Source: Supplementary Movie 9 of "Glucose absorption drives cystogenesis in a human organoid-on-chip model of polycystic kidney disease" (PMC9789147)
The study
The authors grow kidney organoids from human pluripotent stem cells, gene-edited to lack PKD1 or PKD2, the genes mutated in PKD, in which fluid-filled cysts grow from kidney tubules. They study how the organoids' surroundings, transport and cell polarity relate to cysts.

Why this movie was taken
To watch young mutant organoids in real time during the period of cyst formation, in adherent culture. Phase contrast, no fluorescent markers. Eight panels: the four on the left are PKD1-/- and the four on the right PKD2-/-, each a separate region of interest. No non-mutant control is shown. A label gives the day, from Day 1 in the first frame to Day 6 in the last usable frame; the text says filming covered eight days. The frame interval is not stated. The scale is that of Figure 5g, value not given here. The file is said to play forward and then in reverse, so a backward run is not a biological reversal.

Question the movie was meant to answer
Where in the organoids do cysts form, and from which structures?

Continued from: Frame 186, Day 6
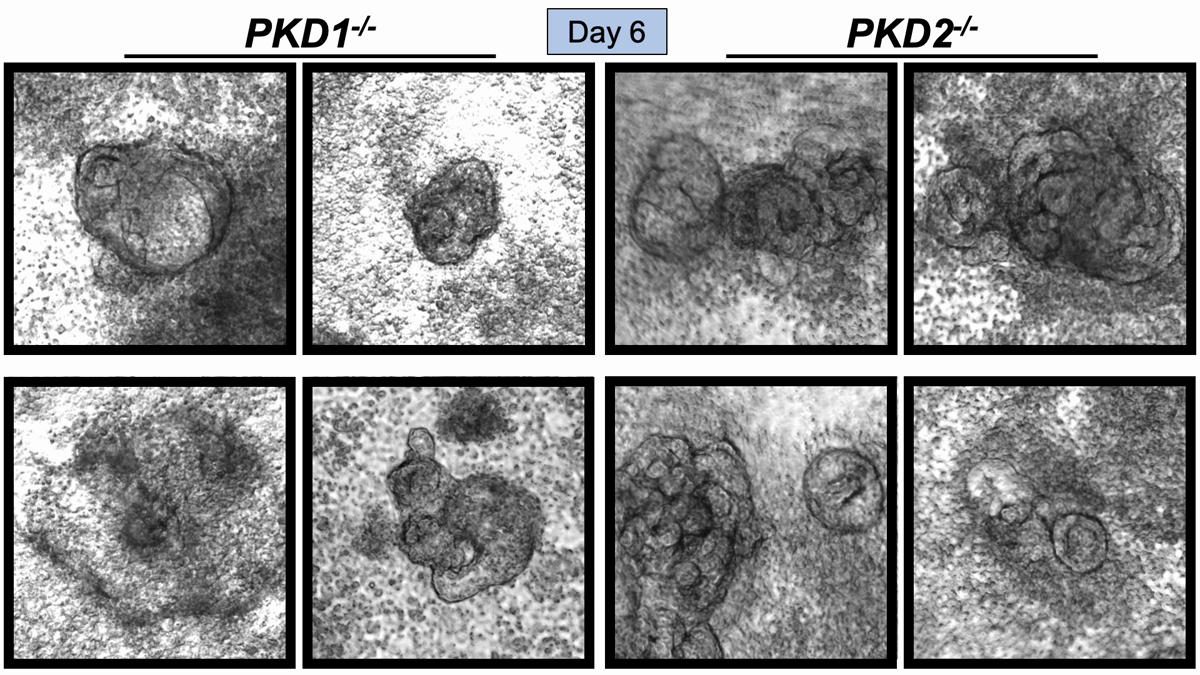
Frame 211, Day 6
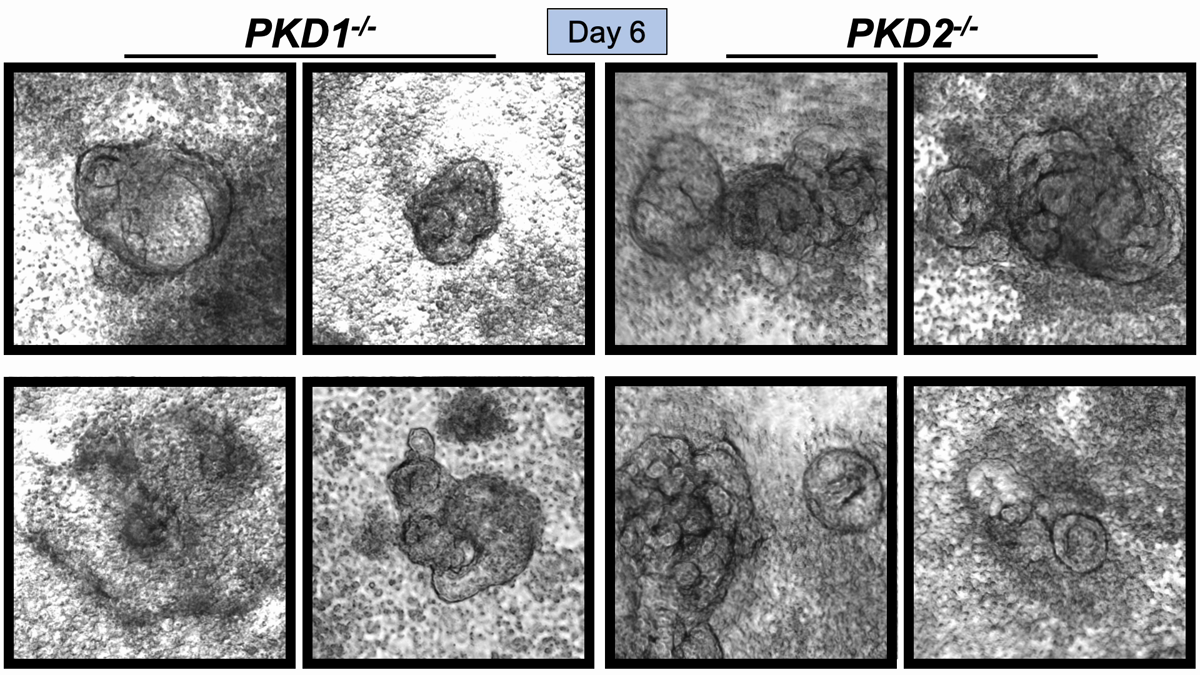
The organoids show no visible change: the PKD2-/- rings keep their width and inner folds, the rounded PKD1-/- organoid keeps its pale compartment, and the small PKD1-/- organoid stays dense. The stromal cells are equally still, so this is probably the Day 6 time point held, and it cannot show whether the lumens are still filling or the small organoid is still losing volume.

What the movie supports so far is local expansion of rounded, closed-looking epithelial structures while nearby folds stay compact, with several of them at an organoid's edge. It is not a strict rule: one widened PKD2-/- ring stands apart from its neighbouring coil with no visible connection, and the rounded PKD1-/- organoid's compartment lies within its outer wall. In earlier work with such organoids, PKD cysts were seen to arise from tubular structures, bound a proximal tubule lectin as strongly as nearby tubules, and did not form in isogenic controls [PMC4620584]; here, segment markers and non-mutant organoids would be needed to say the same.

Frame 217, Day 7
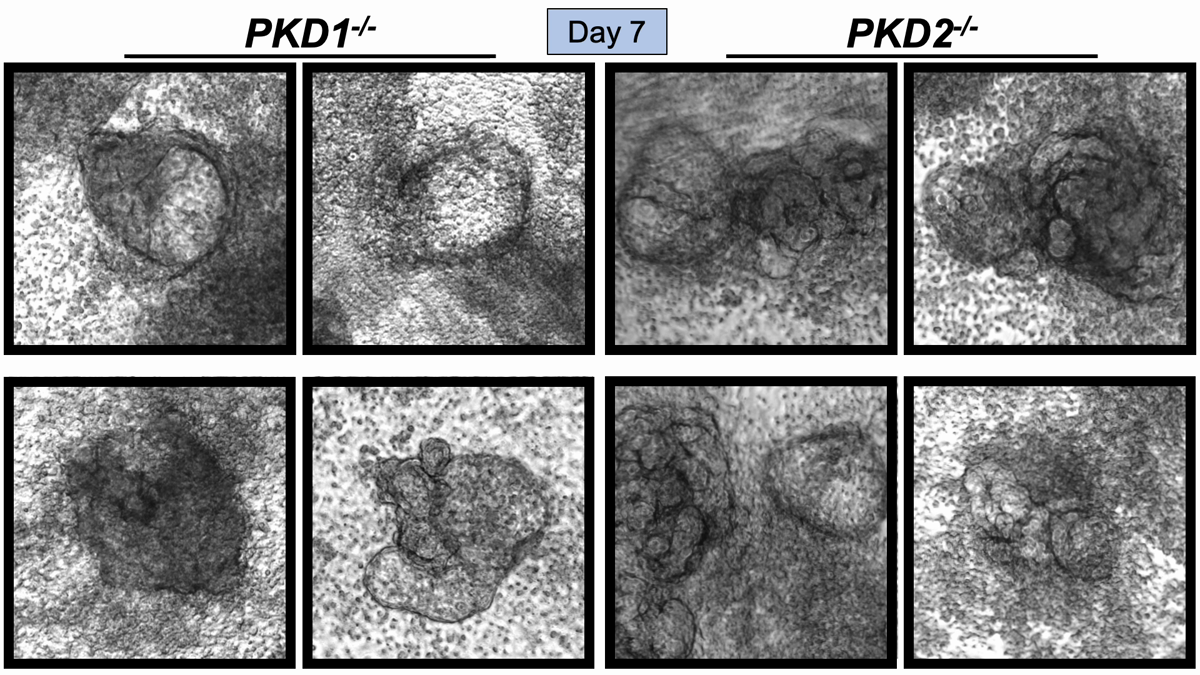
Most of the cyst candidates are larger than when last imaged. In the chain-like PKD1-/- organoid, compared with Day 5, the thin-edged epithelium covers about a third more area, mostly because the small lower pouch has become a broad lobe beside the still-folded column. Fluid entry with wall stretching or cell addition would explain that, and the unequal growth suggests that neighbouring stretches of epithelium yield at different rates.

In PKD2-/-, the isolated ring is nearly half again as wide and has lost its inner body, and two rings beside coils are also broader, though softer focus blurs their walls. Sustained net fluid entry fits; the fourth ring, the former hairpin, is only slightly larger.

The small PKD1-/- organoid, dense on Day 6, is now a much wider, pale ring with a dark remnant on one side. A cyst that leaked and refilled would do this, as in regenerating Hydra spheroids that swell osmotically, rupture and reinflate [PMC8664257], but no rupture or refilling was caught, and flattening, refocusing or a shifted field could contribute.

Expansion is not universal. The rounded PKD1-/- organoid keeps its overall size, although its pale compartment is clearer and longer along the outer wall, and the arc-bearing region is now a dense, sharp-edged patch, perhaps a collapsed cyst or retracted sheet.

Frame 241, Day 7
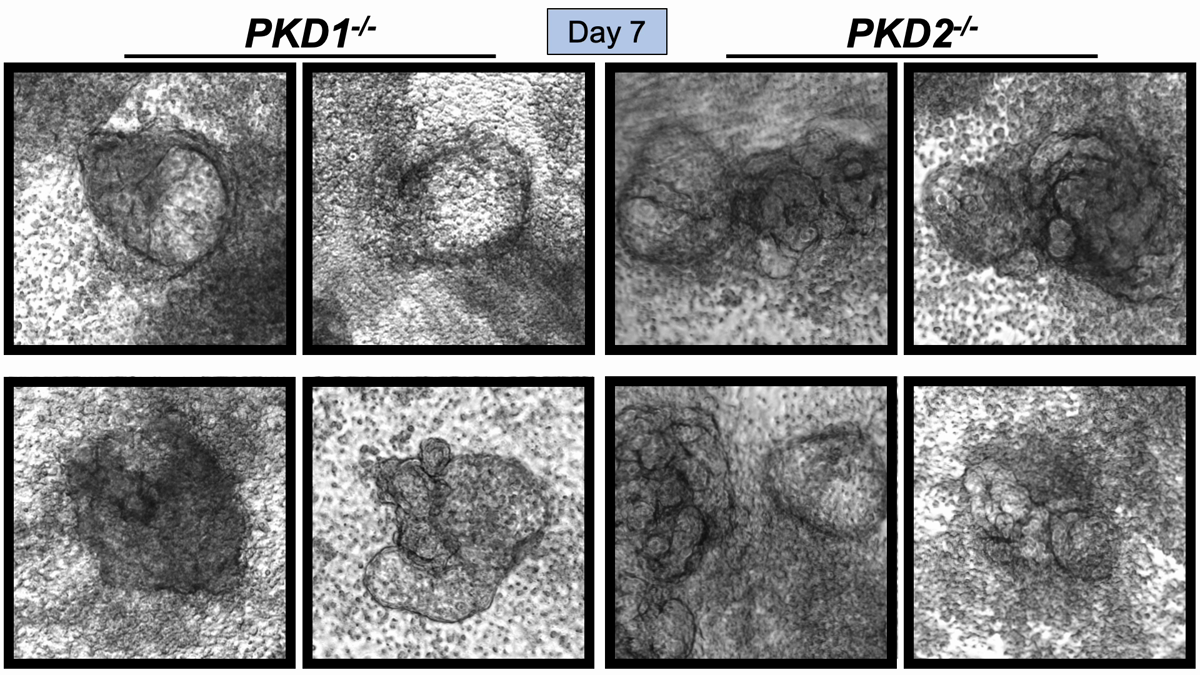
The organoids show no visible change: the small PKD1-/- organoid's ring keeps its width and dark remnant, the chain-like organoid's two lobes keep their thin edges, and the PKD2-/- rings hold their outlines. The surrounding cells are equally still, so this is probably the Day 7 time point held. It cannot show whether the walls are still moving fluid or the cysts have reached a steady size.

In the small PKD1-/- organoid, the stromal texture continues through the ring and its interior is about as pale as stroma outside. That fits a thin-walled, transparent cyst, but also an open ring of epithelium with no sealed lumen, so its size alone does not prove that fluid has returned. The chain-like organoid's continuous, smoothly curved lower edge makes a closed cavity more plausible there, though depth or a fluid tracer would be needed to confirm it.

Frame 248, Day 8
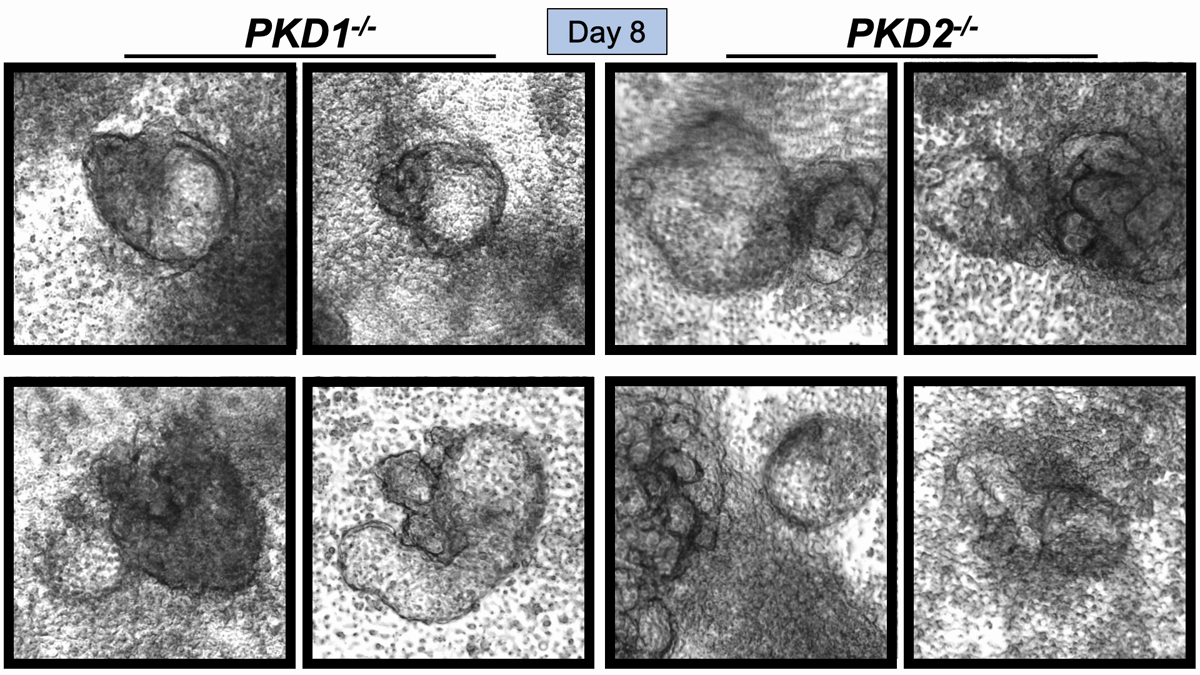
By Day 8 several cysts show the same local pattern: one stretch of epithelium balloons while tissue beside it stays folded. The PKD2-/- ring beside a coil has widened most, by roughly 40% since Day 7, and no longer shows its crossing folds, while the coil's core stays compact. Fluid pressure smoothing the wall fits, or neighbouring sacs merging; the blurred edge, perhaps a dome rising above focus, makes its size uncertain. PKD cysts in an earlier organoid study moved freely above the fixed tubules [PMC4620584], so a raised dome is plausible.

In PKD1-/-, the chain-like organoid's thin-edged epithelium has grown by about a quarter and cleared, and now forms a pale crescent curling around its folded column; its two lumens may or may not have joined. The arc-bearing organoid has a new pale bulge beside its dense tissue. The small organoid's ring is narrower but has a sharp, apparently continuous wall, which favours a closed cyst over the open ring that Day 7 allowed.

Growth still varies. The isolated PKD2-/- ring is sharper but barely larger, the former hairpin is a broader, dark, ill-defined body, and the rounded PKD1-/- compartment has changed little. Tubule identity and dependence on polycystin loss still need segment markers and controls.

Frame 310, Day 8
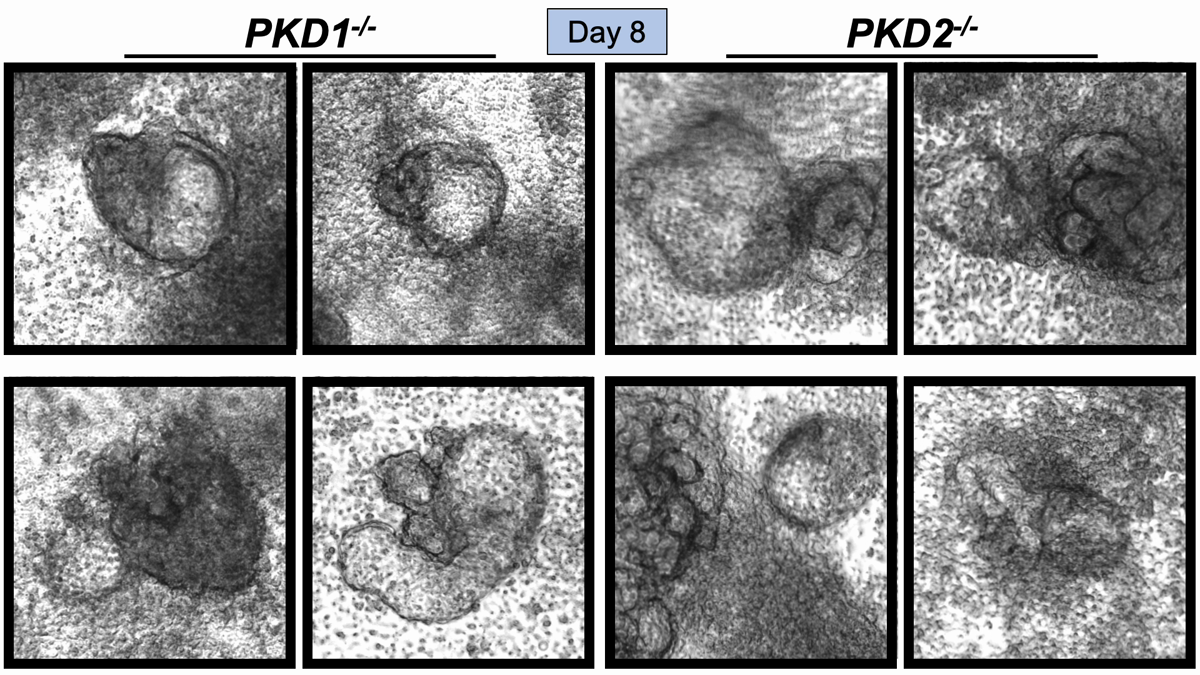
The organoids show no visible change: the chain-like PKD1-/- organoid's pale crescent keeps its thin outer edge around the folded column, the small PKD1-/- ring keeps its wall and dense remnant, and the broad PKD2-/- dome still abuts its neighbouring coil. The surrounding stromal cells are equally still, so this is probably the Day 8 time point held. It cannot show whether the epithelium is still moving fluid or has reached a balance between secretion, leak and wall tension.

The isolated PKD2-/- ring is the exception to cysts sitting against folded tissue, because no folded epithelium is visibly attached to it. It could be a detached segment, or one still connected out of focus. Where cysts do sit directly against compact folds, swelling of one segment of a connected epithelium remains the simplest reading.

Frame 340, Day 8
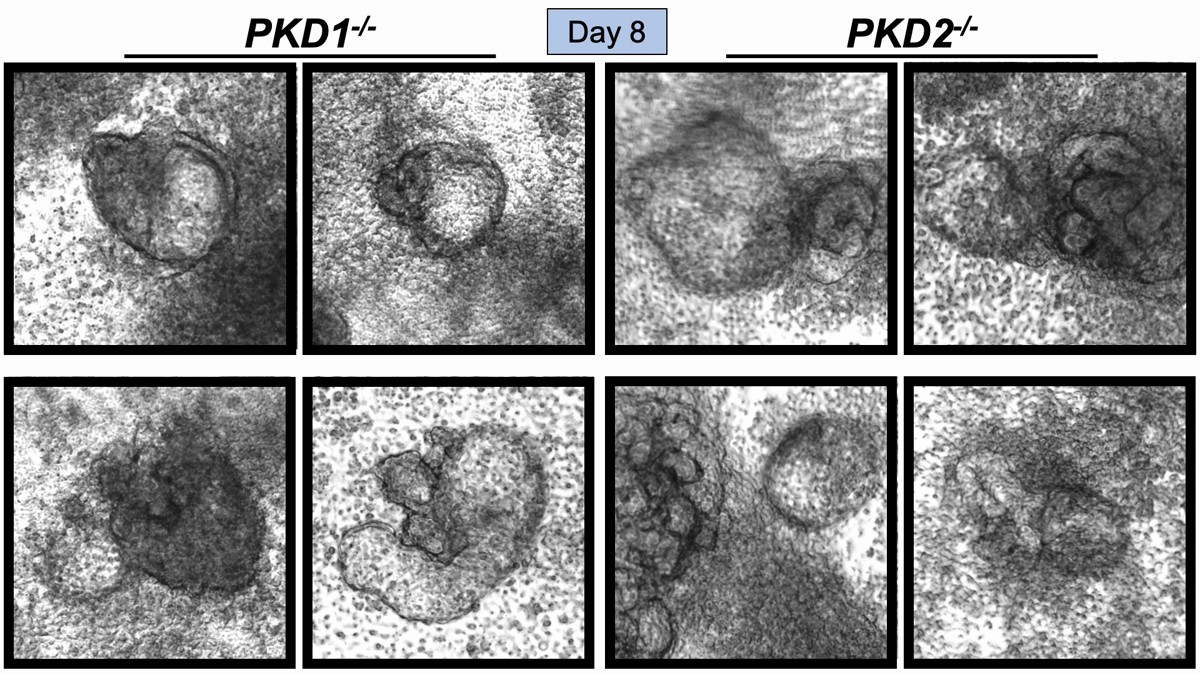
The organoids show no visible change. In both genotypes, the cyst-like epithelium and the folds beside it keep their outlines: the PKD1-/- crescent still wraps its folded column, and the PKD2-/- dome still abuts its neighbouring coil. The stromal cells are just as still, so this is probably the same held Day 8 time point. It adds no evidence that the cysts have stopped growing or that secretion now balances leak.

What holds up is that some epithelium in mutant organoids expands locally, often next to folds that stay compact. Whether those expanding walls are proximal or distal tubule, and which way they move solute, cannot be read from unlabelled daily images.

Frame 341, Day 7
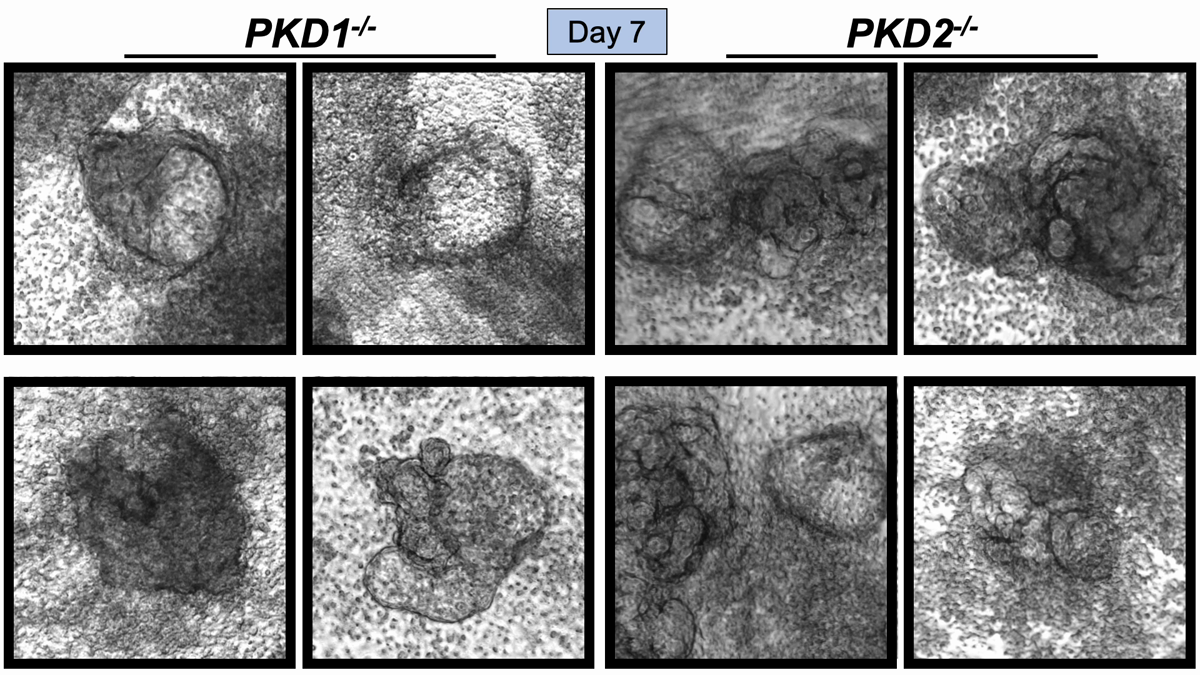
The cysts have not shrunk back overnight: the clock has returned to Day 7 and every organoid matches its earlier Day 7 state, so the movie is now running in reverse. The PKD2-/- dome's apparent collapse into a smaller, folded ring, and the PKD1-/- crescent's return to two lobes, are therefore growth seen backward, not leakage or recovery.

Seeing the two days side by side does help. In forward time the PKD2-/- epithelium loses its crossing folds and widens by roughly 40%, consistent with a filling lumen whose wall unfolds or whose neighbouring sacs merge, although the Day 8 edge is blurred.

The coil beside it does not visibly change its own form as much as its position: the coil's core and the small pale pouch beneath it sit farther from the dome's Day 7 position on Day 8, so its outer coils probably left the view. Cyst expansion could have pushed the coil, but reframing between daily images could do the same.

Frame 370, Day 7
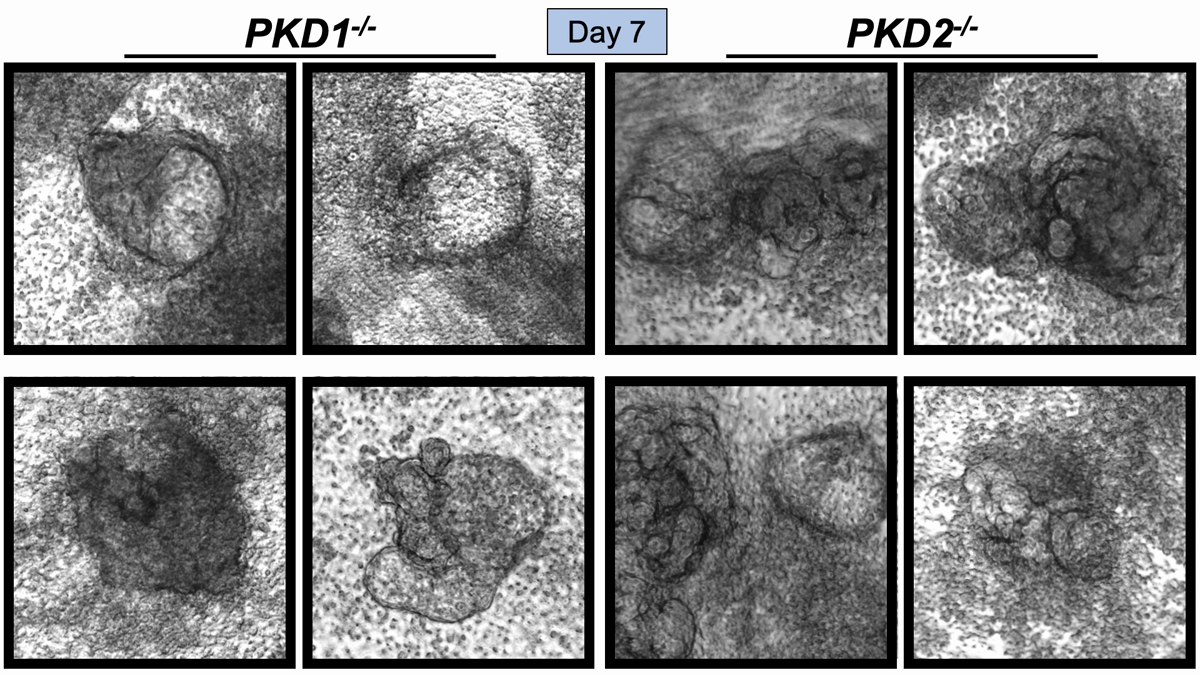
The organoids show no visible change: the PKD2-/- ring beside the coil keeps its crossing folds, the chain-like PKD1-/- organoid keeps its two lobes, and the rounded PKD1-/- organoid keeps its pale compartment against the outer wall. The surrounding cells are just as still, so this is probably the Day 7 time point held during reverse play, with nothing new about fluid transport or leak.

On Day 7 the PKD2-/- ring still contains a smaller, pale, rounded compartment bounded by some of those lines, so two neighbouring sacs could have merged or overlapped by Day 8; in MDCK and pancreatic epithelial spheres, rising luminal pressure does drive separate lumens to fuse [PMC12238380]. In PKD, fluid secretion and proliferation of wall cells are both known to contribute to cyst enlargement [PMC8949594], and unlabelled daily images cannot tell how much each contributes here.

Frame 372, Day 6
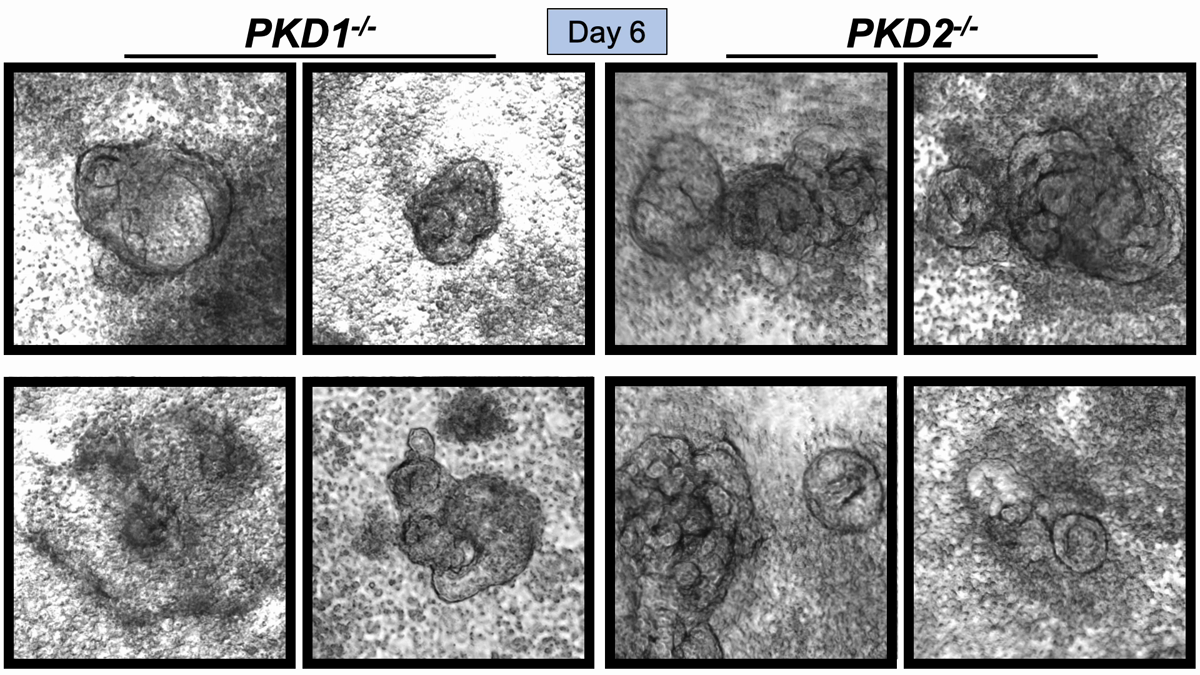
These organoids are not deflating: the clock has stepped back from Day 7 to Day 6 in reverse play, so the apparent shrinkage is expansion seen backward. In forward time, the isolated PKD2-/- epithelium widens by roughly half and loses its folded inner body. That fits fluid filling a lumen, with its wall stretching or adding cells, although the blurred Day 7 edge may exaggerate the gain.

The chain-like PKD1-/- organoid's two-lobed sac appears to contract to a smaller one, but its Day 6 image is the Day 4 image again, stroma included, so this step gives no one-day growth rate. Day 5 is the proper comparison: between Days 5 and 7 its lower pouch grew into a broad lobe while the larger neighbour changed little, so adjoining epithelium expanded unequally, perhaps as separate lumens.

The small PKD1-/- organoid goes, in forward time, from a dense body to a broad, blurred ring, but the surrounding stroma matches so poorly that refocusing or imperfect relocation could contribute. This makes it weak evidence for refilling.

